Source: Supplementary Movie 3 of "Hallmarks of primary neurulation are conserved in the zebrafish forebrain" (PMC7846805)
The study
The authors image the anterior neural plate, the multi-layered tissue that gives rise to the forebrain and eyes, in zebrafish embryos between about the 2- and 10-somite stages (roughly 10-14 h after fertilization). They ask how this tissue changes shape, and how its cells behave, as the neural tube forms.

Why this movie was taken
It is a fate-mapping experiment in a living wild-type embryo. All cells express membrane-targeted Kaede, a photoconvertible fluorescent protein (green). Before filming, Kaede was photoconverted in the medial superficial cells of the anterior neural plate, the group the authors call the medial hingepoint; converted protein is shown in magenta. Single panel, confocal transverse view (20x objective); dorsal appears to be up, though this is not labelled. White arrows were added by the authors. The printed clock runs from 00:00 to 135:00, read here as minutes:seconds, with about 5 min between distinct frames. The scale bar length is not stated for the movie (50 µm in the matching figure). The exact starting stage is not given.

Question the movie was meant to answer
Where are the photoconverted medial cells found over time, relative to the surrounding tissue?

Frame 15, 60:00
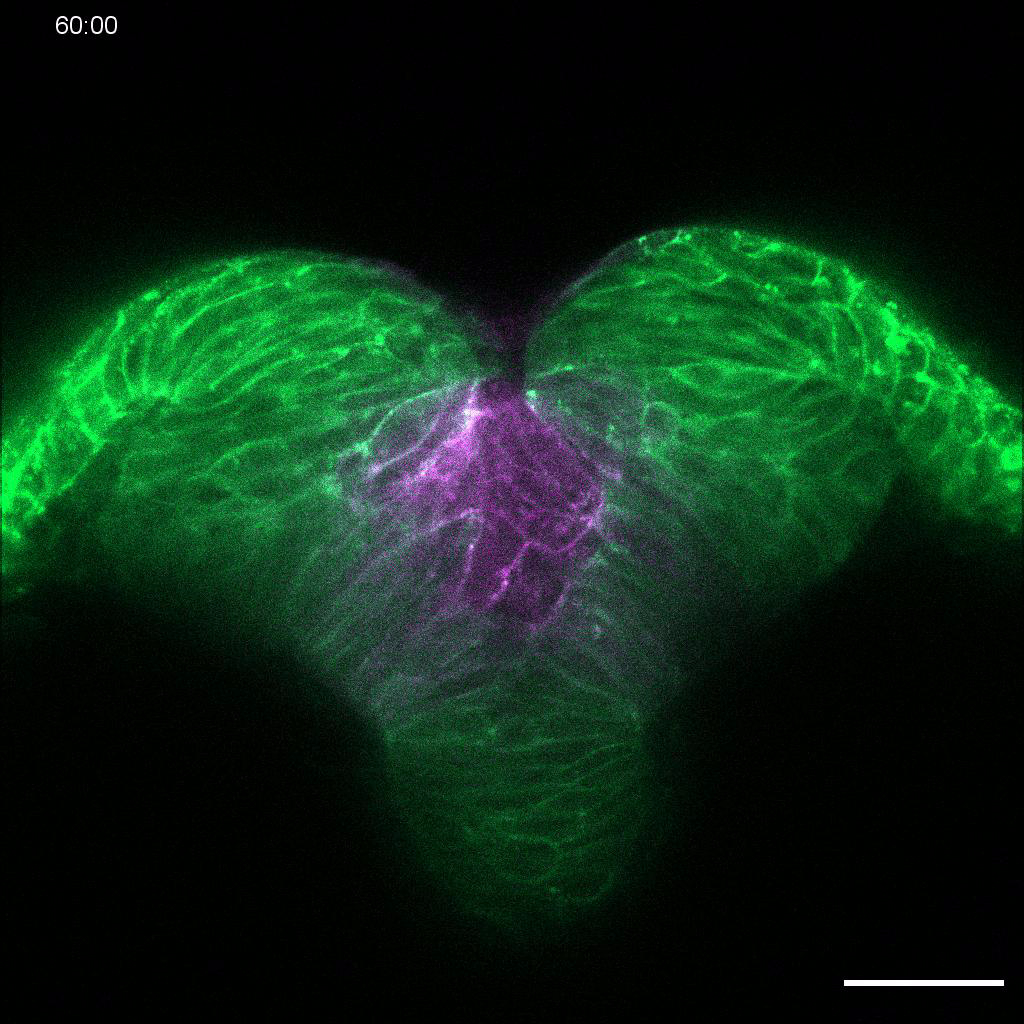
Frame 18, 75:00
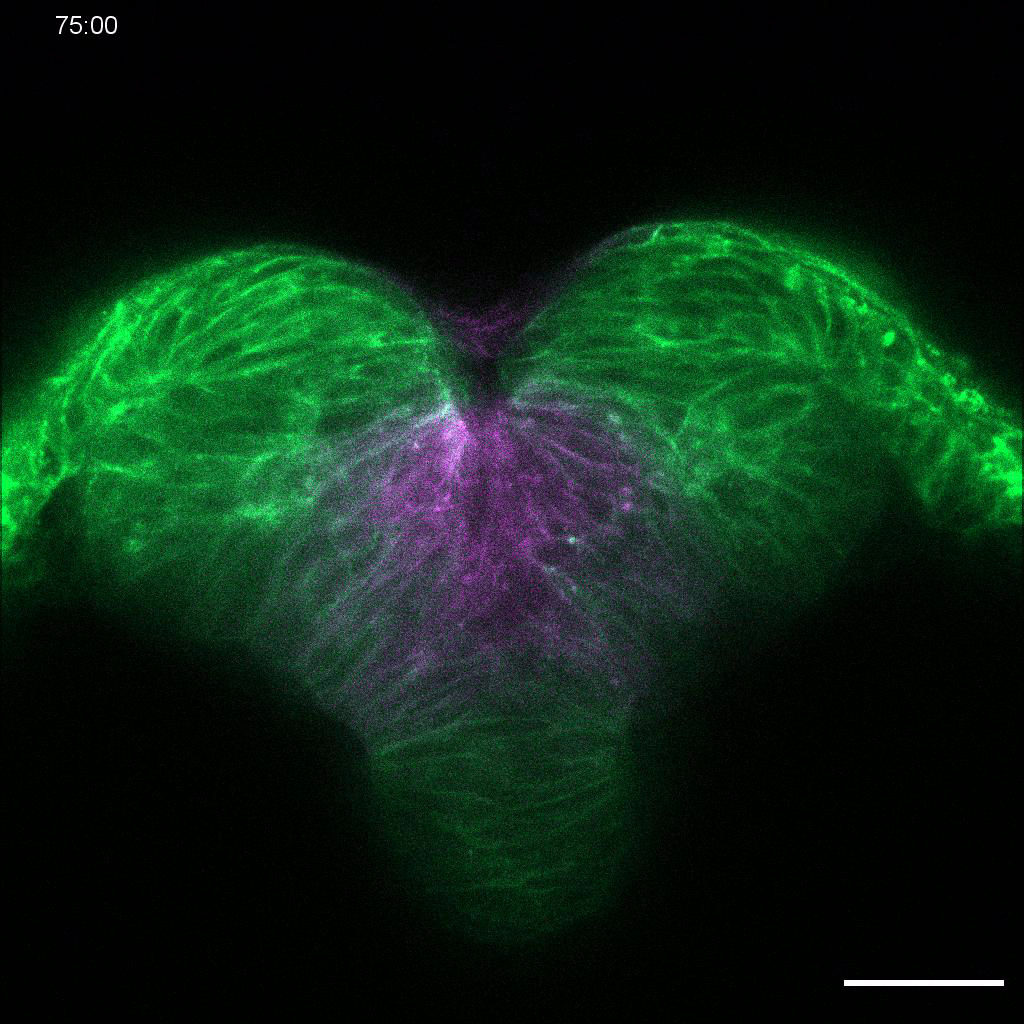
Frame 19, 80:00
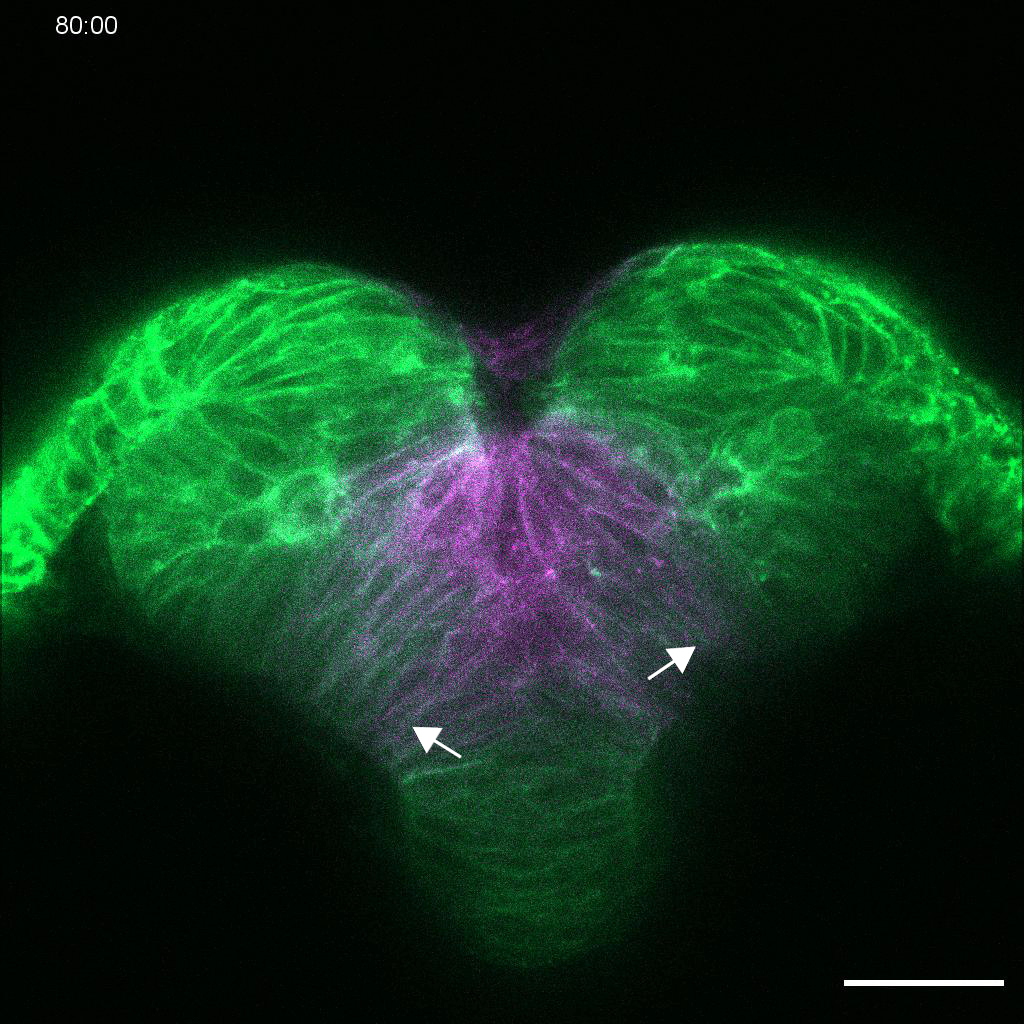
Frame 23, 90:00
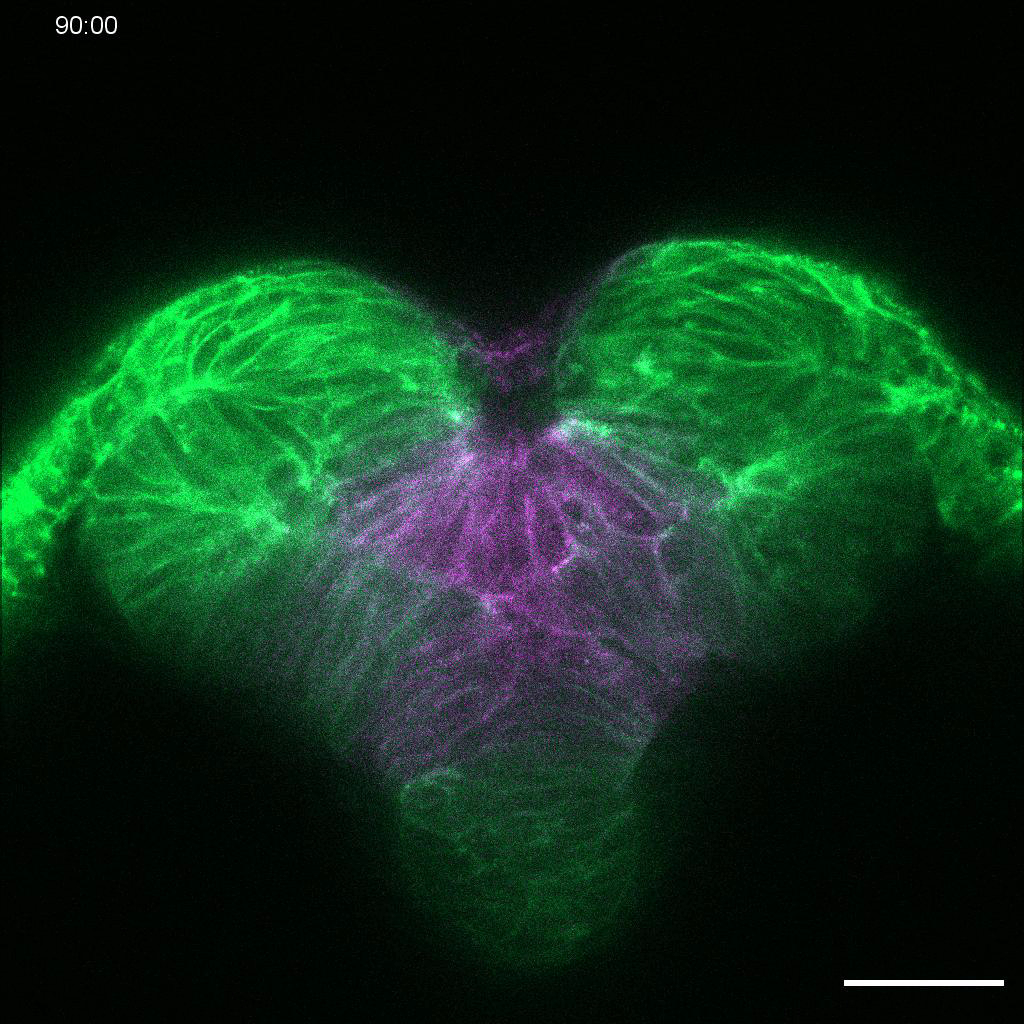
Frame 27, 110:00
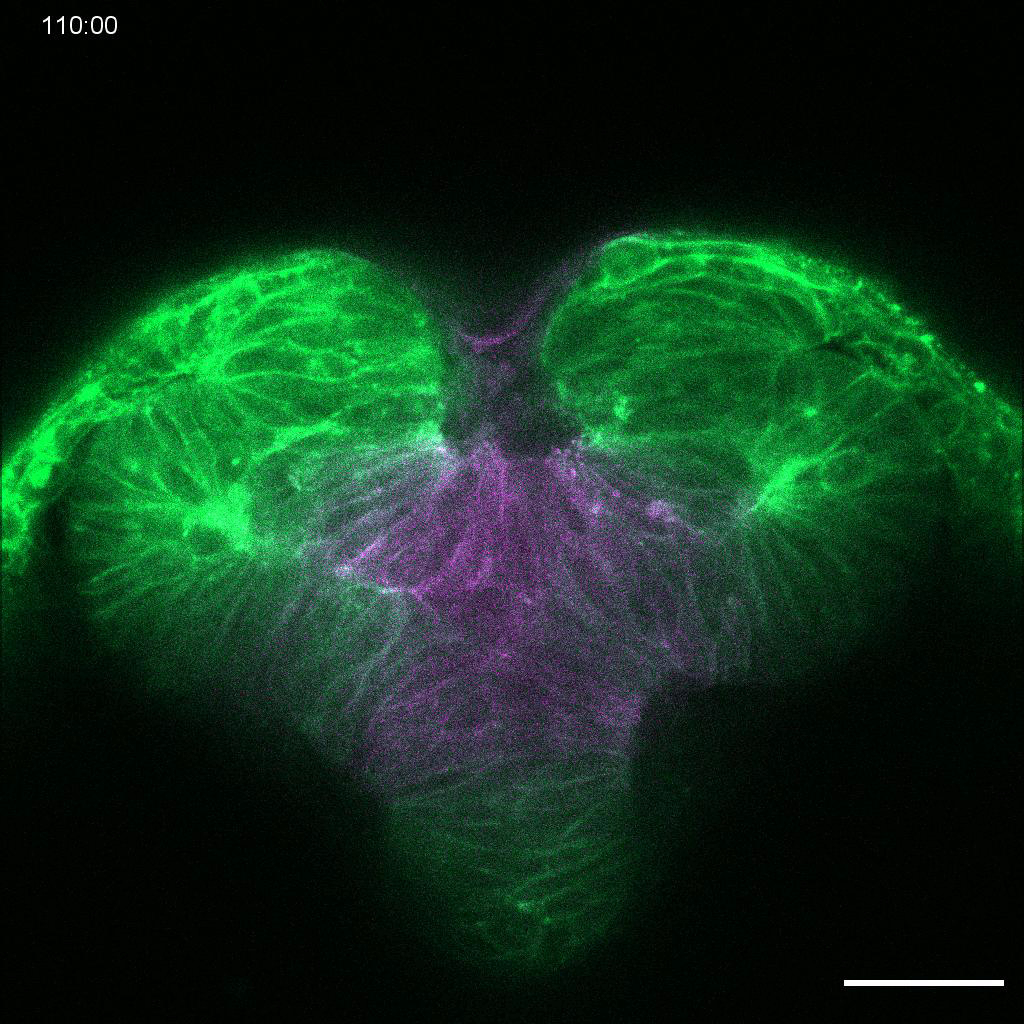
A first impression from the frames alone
Rounded or dividing cells occupy the future focus sites just before the radial foci emerge. Seen: on one flank a large oval cell (65:00) is replaced by two touching spheres (70:00). A bright membrane mesh lies at nearly the same tissue position at 75:00-80:00, and a radial focus at 85:00-90:00. On the other flank a large round cell sits at the later focus site at 80:00, and a focus is there at 85:00-90:00. Established: in some epithelia the post-mitotic midbody marks where a new apical surface and lumen form, and zebrafish neural progenitors can place polarity protein at the cleavage plane. Inference: divisions may seed or position the optic foci, and neighbours then orient toward them. The opposite order is at least as plausible, because neuroepithelial cells normally divide next to an apical surface that already exists.

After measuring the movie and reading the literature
Division near one future eye focus, cause untested
In one of two eye-forming flanks of a single fish embryo, one cell appears to divide close to where neighbouring cells later converge, but the other flank shows no clear division, the movie cannot say which came first, and published work describes polarity in this tissue without a preceding midline-crossing division.

Untested first: the claim needs polarity-marker timing, midbody position, fast volumetric imaging and a block of mitosis. None can be done on this movie, and my one attempt to count mitoses automatically was too unselective to use.

What is seen. In 1 of 2 flanks of one embryo, a closed oval cell at 65:00 is replaced at 70:00 by two touching spheres of about half its length, which reads as a division. The later focus, carried back by registration, lies 6-9 µm away, and only 3-7% of surrounding tissue is that close. This is one event selected afterwards, at a scale assumed from Fig 5g. In the other flank there is one oval outline at 80:00, about 13 µm off, with no split. So the reported two-sided pattern is half confirmed.

What went against my own reading. I first thought the left site was bright before its oval. A control with same-size windows showed that 20-56% of the flank was as bright at 60-70 min; only 75:00 is suggestive (10%, or 29% in a tighter window). Nor is a focus detectable on the right before its division. Both nodes stand out from 80:00, precisely where the recording jumps by about 30 by 23 px and changes brightness. Clear radial order follows at 90-95 min on the right and by about 105 min on the left. The movie therefore does not decide whether division or focus came first.

What it probably means (inference). The foci are forming apical surfaces: the source stains Pard3-GFP, ZO-1 and N-cadherin there at 5 somites. In the nearest paper, PMC3898423, most marginal eye-field cells have polarised Pard3 at 3-4 somites without a preceding midline-crossing division, and dividing cells then move their nuclei apically and reintegrate. An ordinary division near an assembling apical zone is the simplest account, but coincidence in a single plane is a serious rival: three of seven hand-listed sightings were 25-40 µm away.

Seeding by division is not excluded. It has a precedent in Kupffer's vesicle, and division is needed for ectopic neural lumens; against that, apical-site placement proceeds without division in mouse stem-cell clusters. No other opened movie (0 of 3) can test repetition. What remains new is the timing of one division beside one focus, too little to build on.

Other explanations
1. Division seeds or positions the focus. FOR: right pair 6-9 µm from the projected focus (area share 3-7%) about 20-25 min before clear radial order; no detectable focus earlier; precedent in Kupffer's vesicle. AGAINST: 1 of 2 flanks; no mitosis shown on the left; polarity without preceding c-division in this tissue, although that does not exclude every kind of division. About 10%.
2. Coincidence or plane change. FOR: single plane, one event picked afterwards, jump at f18-19, round cells elsewhere. AGAINST: the right pair is close to the registered site. About 25%.
3. The round outlines are non-mitotic core cells in rosette-like clusters. FOR: rounded core cells form such clusters with coordinated Pard3. AGAINST on the right: one oval to two half-size spheres in 5 min is typical of division. About 5% for the right; open for the left oval.

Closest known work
Nearest: PMC3898423 (Ivanovitch 2013, opened). Same tissue and stages: early polarity without a preceding c-division, apical mitoses with reintegration, rosette-like core clusters. Left as new: only the timing of one flank division beside one later focus; too little to count as a finding.
PMC7062744 (opened in passages): cytokinetic bridges at the rosette centre needed for the Kupffer's vesicle lumen; different organ.
PMC9753465 (opened in passages): division dispensable for AMIS localisation in mouse ES-cell clusters; cites division-independent Pard3 and ZO-1 localisation in zebrafish neural rod.
PMC3623869 (opened in passages): ectopic lumens of older transplanted cells are abolished by blocking division, evidence for a role of division in a different setting.

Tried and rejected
My first reading, that the left site was already bright before its oval, was withdrawn: a maximum in a 61 px window ranks high almost anywhere, and the window control gave 20-56% at f15-17. An automatic ring detector returned nothing once, then 3,293 candidates dominated by gaps, edges and spindle cells, although it recovered the f17 sphere. It was too unselective, so enrichment of mitoses at the site is untested. A check failed on an argument error; a check requested the main movie's own number and was refused. Gain steps were handled by local normalisation and ranks.

